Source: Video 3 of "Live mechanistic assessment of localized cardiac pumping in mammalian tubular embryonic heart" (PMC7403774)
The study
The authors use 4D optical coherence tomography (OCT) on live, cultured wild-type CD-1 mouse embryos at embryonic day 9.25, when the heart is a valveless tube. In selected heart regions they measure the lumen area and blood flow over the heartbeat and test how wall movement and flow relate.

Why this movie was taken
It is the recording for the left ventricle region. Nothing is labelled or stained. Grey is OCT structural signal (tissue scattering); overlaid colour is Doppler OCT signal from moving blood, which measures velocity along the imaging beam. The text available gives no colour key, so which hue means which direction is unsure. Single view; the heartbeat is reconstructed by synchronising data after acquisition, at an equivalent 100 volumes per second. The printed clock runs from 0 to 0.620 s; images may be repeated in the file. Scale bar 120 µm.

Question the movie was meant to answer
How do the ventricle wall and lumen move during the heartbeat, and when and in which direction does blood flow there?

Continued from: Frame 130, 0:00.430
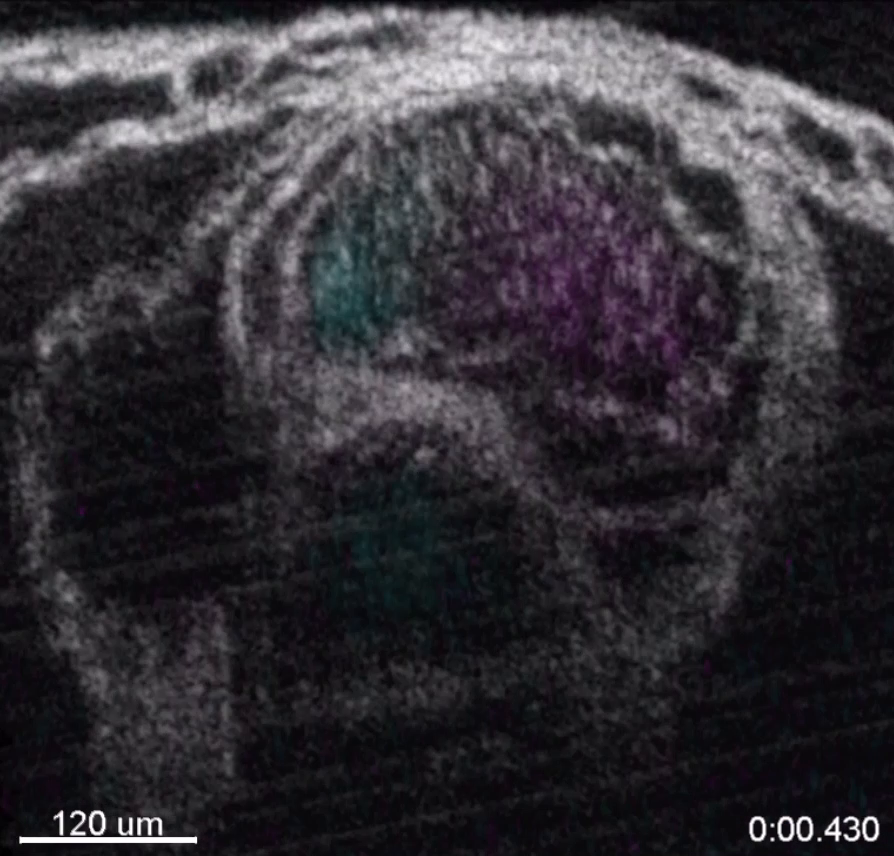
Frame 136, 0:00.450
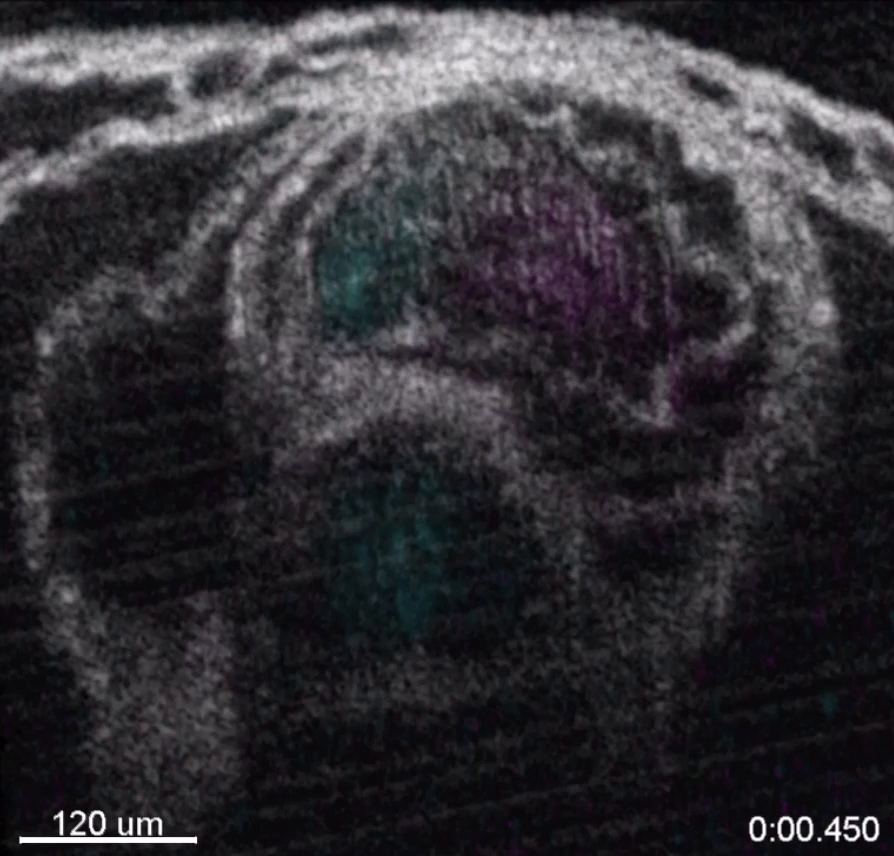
The ventricle is now contracting, and the lining closes in most on the previously fixed side. Over 20 ms the endocardium there moves inward by roughly 20 µm, folding into sharp ridges by 0.440 s, while the outer wall hardly moves and the jelly pockets between them enlarge. This fits shortening muscle around a nearly incompressible jelly: the jelly thickens inward and the lining buckles, so a small muscle movement narrows the lumen greatly. Tissue sliding through the plane could exaggerate it. The free-side lining shifts inward by only about 5 µm.

Inflow weakens and retreats toward mid-lumen as its channel narrows, while the free-side stream broadens without clearly speeding up. Blood is thus probably being displaced toward the outlet while the last inflow still arrives.

The signal beneath the inner curvature strengthens more than the stream above it, which favours real flow in a deeper segment over carry-over. A sliver of inflow-sign signal in a jelly pocket probably reflects tissue motion or carry-over, not blood.

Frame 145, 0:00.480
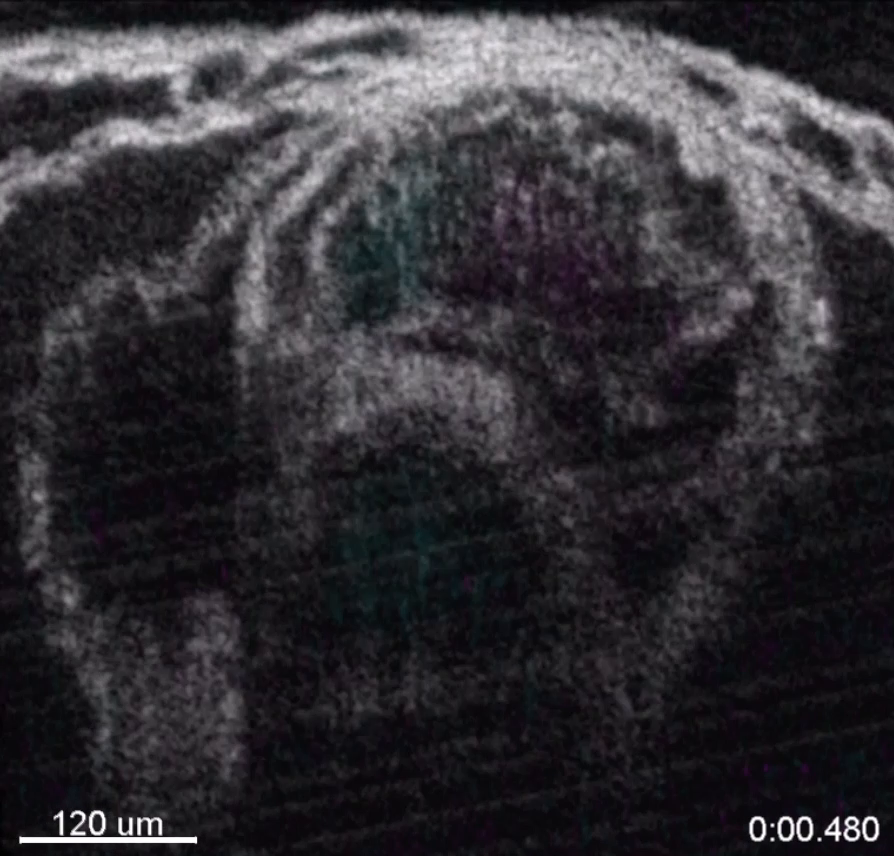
The ventricle keeps contracting, yet all its visible flow slows. The free myocardium and endocardium move inward together by roughly 6-12 µm with the jelly gap intact. On the opposite side the lining closes further, by roughly 20-30 µm, around enlarged jelly pockets, while the outer wall barely shifts. Both sides now narrow the lumen, as expected if muscle shortening is amplified by jelly and folded endocardium, though motion through the plane may contribute.

Inflow declines throughout the interval, to less than half its strength at 0.450 s, while the free-side stream changes little until about 0.460 s and then weakens too. Signal beneath the inner curvature fades alongside them, so these flows probably share a driver upstream: a waning atrial push, or an inflow limb that has squeezed out most of its blood. That weakens the idea that squeezing of the free wall drives the free-side stream, since true ejection there should speed it up. The ventricle may instead be expelling blood across the beam or out of this plane, where Doppler would underestimate it. Neither stream has reversed.

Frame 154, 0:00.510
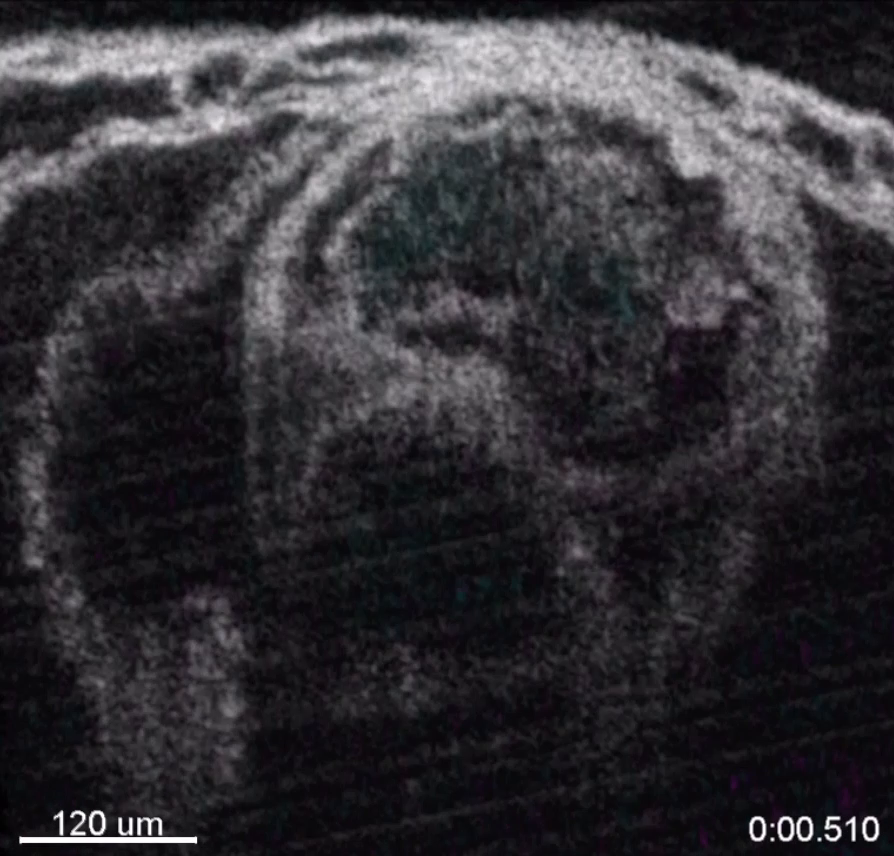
The ventricle keeps contracting as its inflow ends and, in part of the old inflow channel, begins to reverse. Inflow fades within about 10 ms and is nearly gone by 0.500 s; a small patch of opposite sign then emerges there and is distinct by 0.510 s. Without a valve, rising ventricular pressure could push blood back once the upstream push fails, and retrograde flow has been recorded in E9.0 mouse hearts (PMC7712379), but the patch could equally be blood turning toward the outlet.

The free-side stream persists, weaker but spread toward the body wall. Signal beneath the inner curvature almost disappears, so the shared upstream driver I proposed cannot explain everything: squeezing of the free wall may now sustain the free-side stream.

The free-side endocardium moves inward by roughly 13-16 µm, more than the outer face of the myocardium, and the lining over the inner curvature lifts as a jelly-like gap opens beneath it. This again suggests jelly amplifying muscle shortening, although motion through the plane may contribute. Signal in the fixed-side jelly pocket still probably reflects tissue motion.

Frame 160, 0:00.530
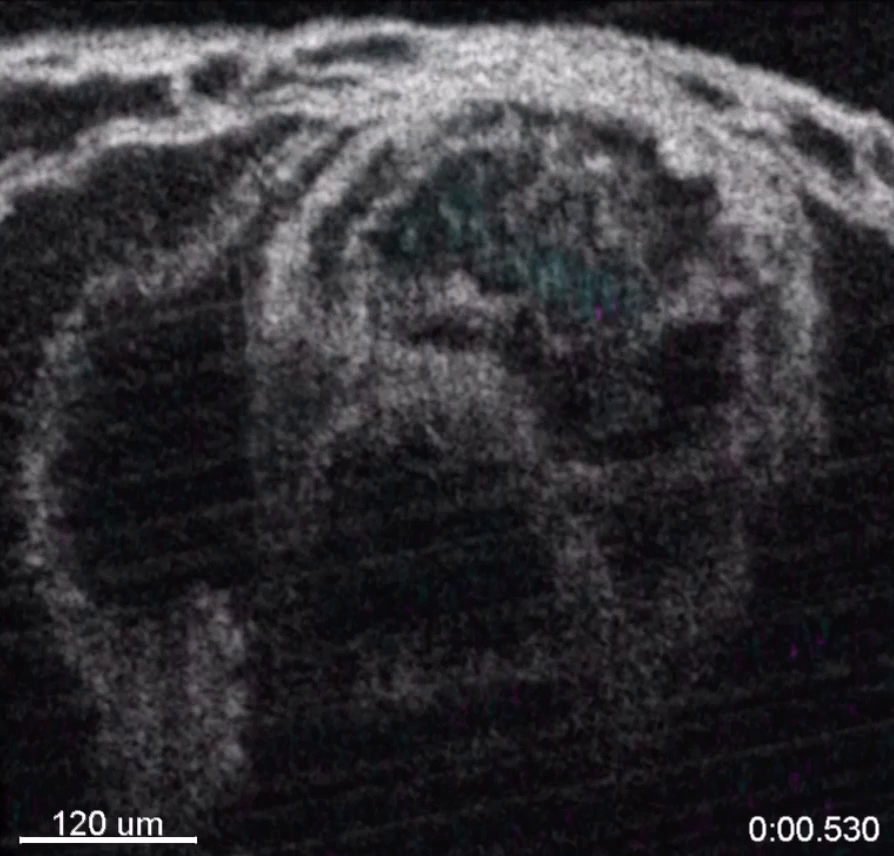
The ventricle is still contracting, and nearly all the blood visible in its lumen now carries the sign of the free-side stream. The patch in the old inflow channel strengthens and lengthens by 0.520 s, then extends toward that stream by 0.530 s. It is therefore sustained flow, growing while the wall closes in and inflow is absent, so the ventricle's own squeeze is now the likeliest driver. Because this blood retraces the former inflow path, backflow toward the atrium through the valveless junction remains plausible, but a turn toward the outlet would look the same in one plane.

The free myocardium moves inward by roughly 8-10 µm and its endocardium by slightly more, crowding the free-side stream into a smaller area without clearly speeding it up. The fixed-side lining moves little, so narrowing has shifted to the free side. The fading signal in the fixed-side jelly pocket fits slowing tissue motion there. A few inflow-sign specks beside the strongest flow are too sparse to show inflow.

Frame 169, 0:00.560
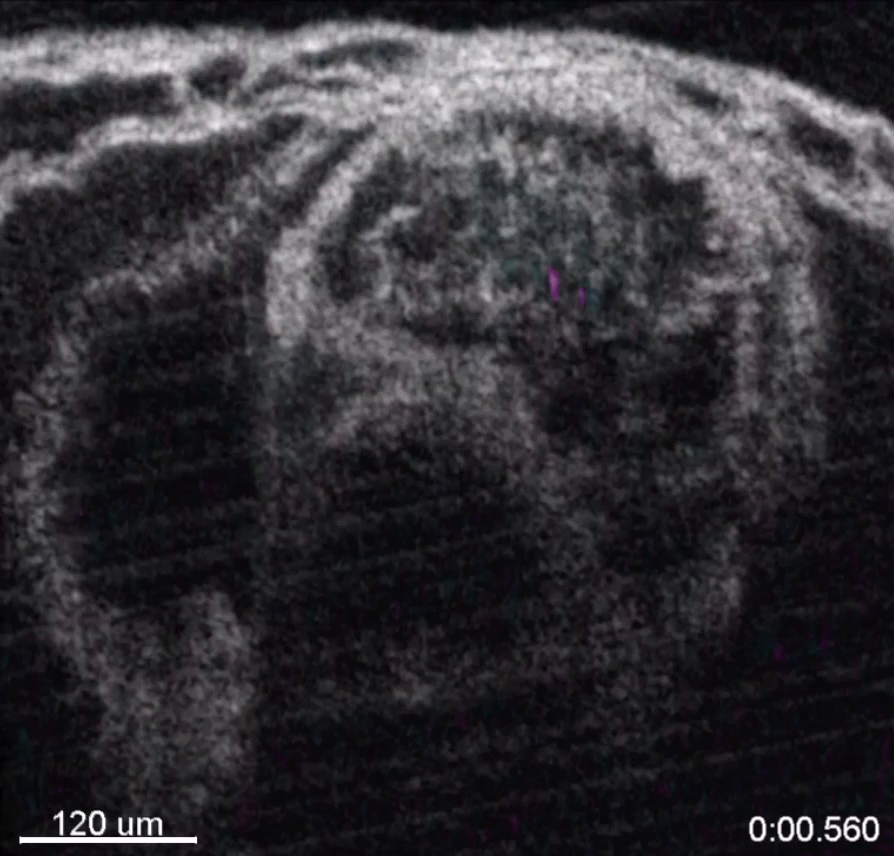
The ventricle is probably nearing the end of its squeeze: the wall still closes in, but its blood is losing speed. The free myocardium moves inward by roughly another 10 µm, most clearly at its deeper end. The endocardium beneath it folds into a sharp hook while the jelly pocket behind it widens. The lining therefore does more than follow the muscle, again consistent with jelly and buckling amplifying its shortening, though motion through the plane may contribute.

The outflow-like stream holds through 0.540 s, then fades, first beside the free endocardium and then along the old inflow path, leaving a faint trace mid-lumen. Ejection is probably running down as little displaceable blood remains, although flow across the beam would be missed. Grainy scattering now fills more of the narrowed lumen, consistent with slowed or crowded blood cells.

The inflow-sign specks enlarge slightly but stay isolated, so refilling has not visibly begun.

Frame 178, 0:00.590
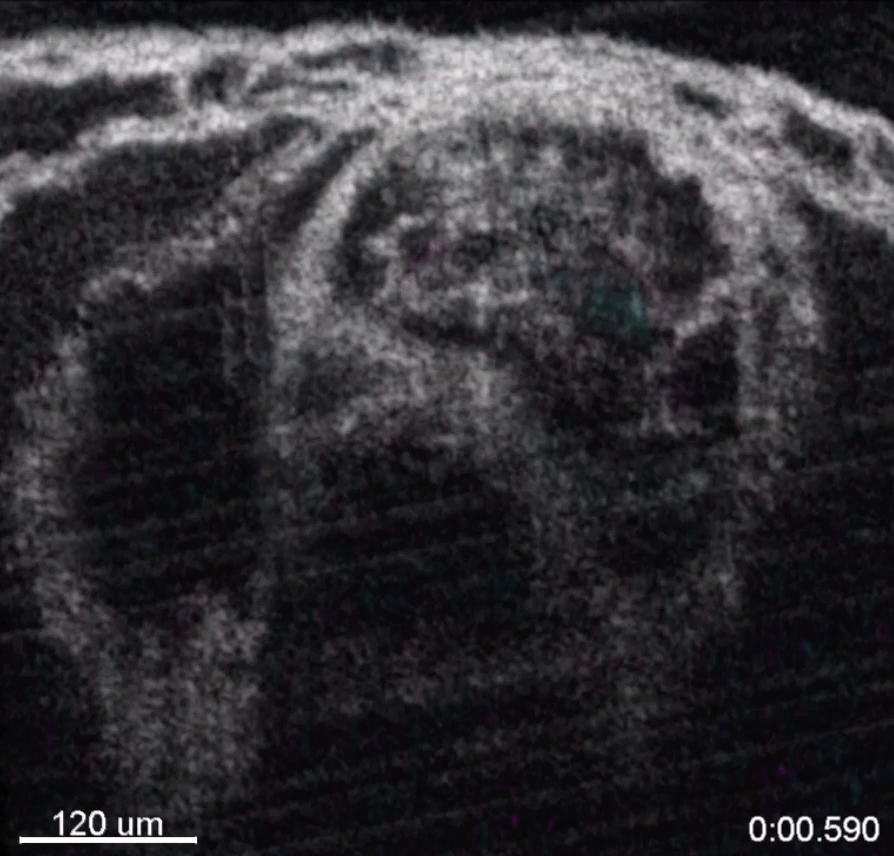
The ventricle is still squeezing on its free side while its fixed side has begun to give way, with little blood left moving. The free myocardium shifts inward by roughly 9-13 µm, continuing to the end of the interval as a thick band, and the free-side hook of endocardium stays crumpled around a small dark pocket. On the opposite side the lining's ridge becomes sharper and, from about 0.570 s, moves outward by roughly 15 µm over a well-defined jelly pocket. The side that closed first is probably relaxing first, though motion through the plane may contribute.

The mid-lumen trace of outflow-like flow fades, while the same sign gathers into a small patch at the deep end of the old inflow channel, distinct by 0.590 s. Blood there may be displaced back toward the atrium by the squeezing free side, or drawn into the channel as its lining moves away; an out-of-view turn toward the outlet also remains possible.

The inflow-sign specks are gone by 0.570 s, so they were not early refilling. Faint tint of that sign among the free-side folds is probably tissue motion or noise.

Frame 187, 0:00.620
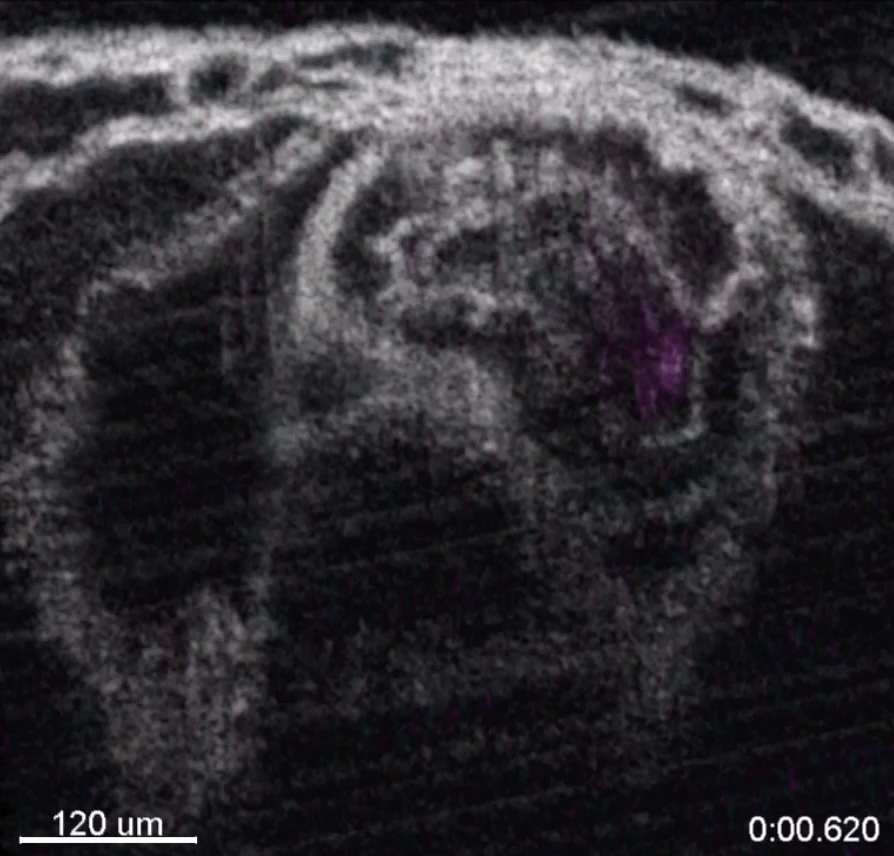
The ventricle switches from emptying to refilling, and it relaxes unevenly. The lining on the fixed side, already retreating, moves outward by roughly another 20-30 µm and reopens the old inflow channel, while the free myocardium edges inward by perhaps another 3-10 µm and its lining stays crumpled. The fixed side was the first to close and is the first to reopen, so relaxation probably travels in the same order as contraction. Recoil of stretched jelly, proposed to power refilling in embryonic hearts (PMC6463132), could be drawing blood in, but pressure from upstream could also push the lining aside. The lining moves well before inflow-sign signal becomes strong, which favours relaxation or recoil, though motion through the plane may contribute.

Inflow-sign flow appears beside this lining by 0.610 s and fills the channel by 0.620 s. The last outflow-like patch fades mid-lumen and briefly coexists with the new inflow, so it may have been turning blood rather than backflow.

The same channel carried inflow at clock zero, so this return to filling fits a closing cardiac cycle, before the free wall visibly re-expands.

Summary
The embryonic ventricle works as a muscle tube lined by a folding endocardium, with presumed cardiac jelly between the two. It fills for more than half the beat, with two surges of inflow, and then squeezes as a wave. From 0 to about 0.14 s the free wall moves outward and the muscle thins, while its lining unfolds and single-sign blood flow spreads, then fades. Filling slows to a trickle from about 0.18 to 0.28 s. A second push grows from about 0.29 s, probably driven by the atrium at first, and peaks near 0.41 s over a wider area than the first, though not visibly faster along the beam. By then an opposite-sign stream runs beside the free wall, probably blood turning through the loop.

The ventricle starts contracting at about 0.38 s, at the deep end of the fixed side where inflow enters. The deeper free wall follows by about 0.43 s, the fixed lateral lining at about 0.44 s, and the free wall keeps moving inward until about 0.61 s. Inflow is nearly gone by 0.50 s, opposite-sign flow then occupies most of the detectable stream until about 0.54 s, and it fades while the free side still squeezes. The fixed-side lining retreats from about 0.57 s and inflow-sign blood returns by 0.62 s, while the free-side lining is still crumpled. The next image repeats time zero, so one beat lasts roughly 0.63 s.

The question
The movie answers the question partly. Wall and lumen motion are clear: the lumen is small at 0, widens quickly to about 0.14 s and slowly until about 0.37 s, is already narrowing at its inflow end by 0.40 s, and begins reopening on one side by 0.59 s. Flow timing is fairly clear: one sign accompanies filling, both signs coexist around 0.39–0.48 s, and the opposite sign dominates at 0.51–0.54 s during contraction.

Anatomical direction is inferred, because Doppler sees only velocity along the beam and neither inlet nor outlet is visible. Ejection and backflow therefore cannot be separated. The sequence suggests outside pressure drives the second push while the wall still yields, up to about 0.37 s, and that the ventricle's own squeeze contributes from about 0.38 s, but it does not prove this. A later review by the study's authors describes both pushing and suction in the ventricles at this stage (PMC9409458).

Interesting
1. The lining closes far more than the muscle moves: about 20 µm or more at 0.43–0.45 s with little lateral outer-wall motion. Jelly and buckling may amplify muscle shortening. I am moderately confident, as tissue could slide through the plane. Degrading hyaluronan, with 3D tracking of both layers, would test it.

2. Inflow comes in two surges (0–0.14 s and about 0.29–0.43 s), resembling early and atrial filling in mature hearts. The second adds little lumen area here, and its peak overlaps the first squeeze of the inflow end, so much of it may be blood passing through. I am fairly confident of the two surges, less so of the atrial source. Imaging the atrium on the same clock, or delaying atrial contraction by optical pacing, would test it.

3. The fixed side closes first (about 0.38 s) and reopens first (about 0.57 s), while the free muscle is still moving inward, and its lining moves before strong inflow appears. A contraction wave starting at the inflow, as described in vertebrate embryonic hearts (PMC6463132), followed by relaxation in the same order would explain this; jelly recoil might then draw blood in. I am moderately confident of the order and have low confidence in suction. Calcium imaging alongside OCT and local pressure measurement could separate suction from upstream pushing.

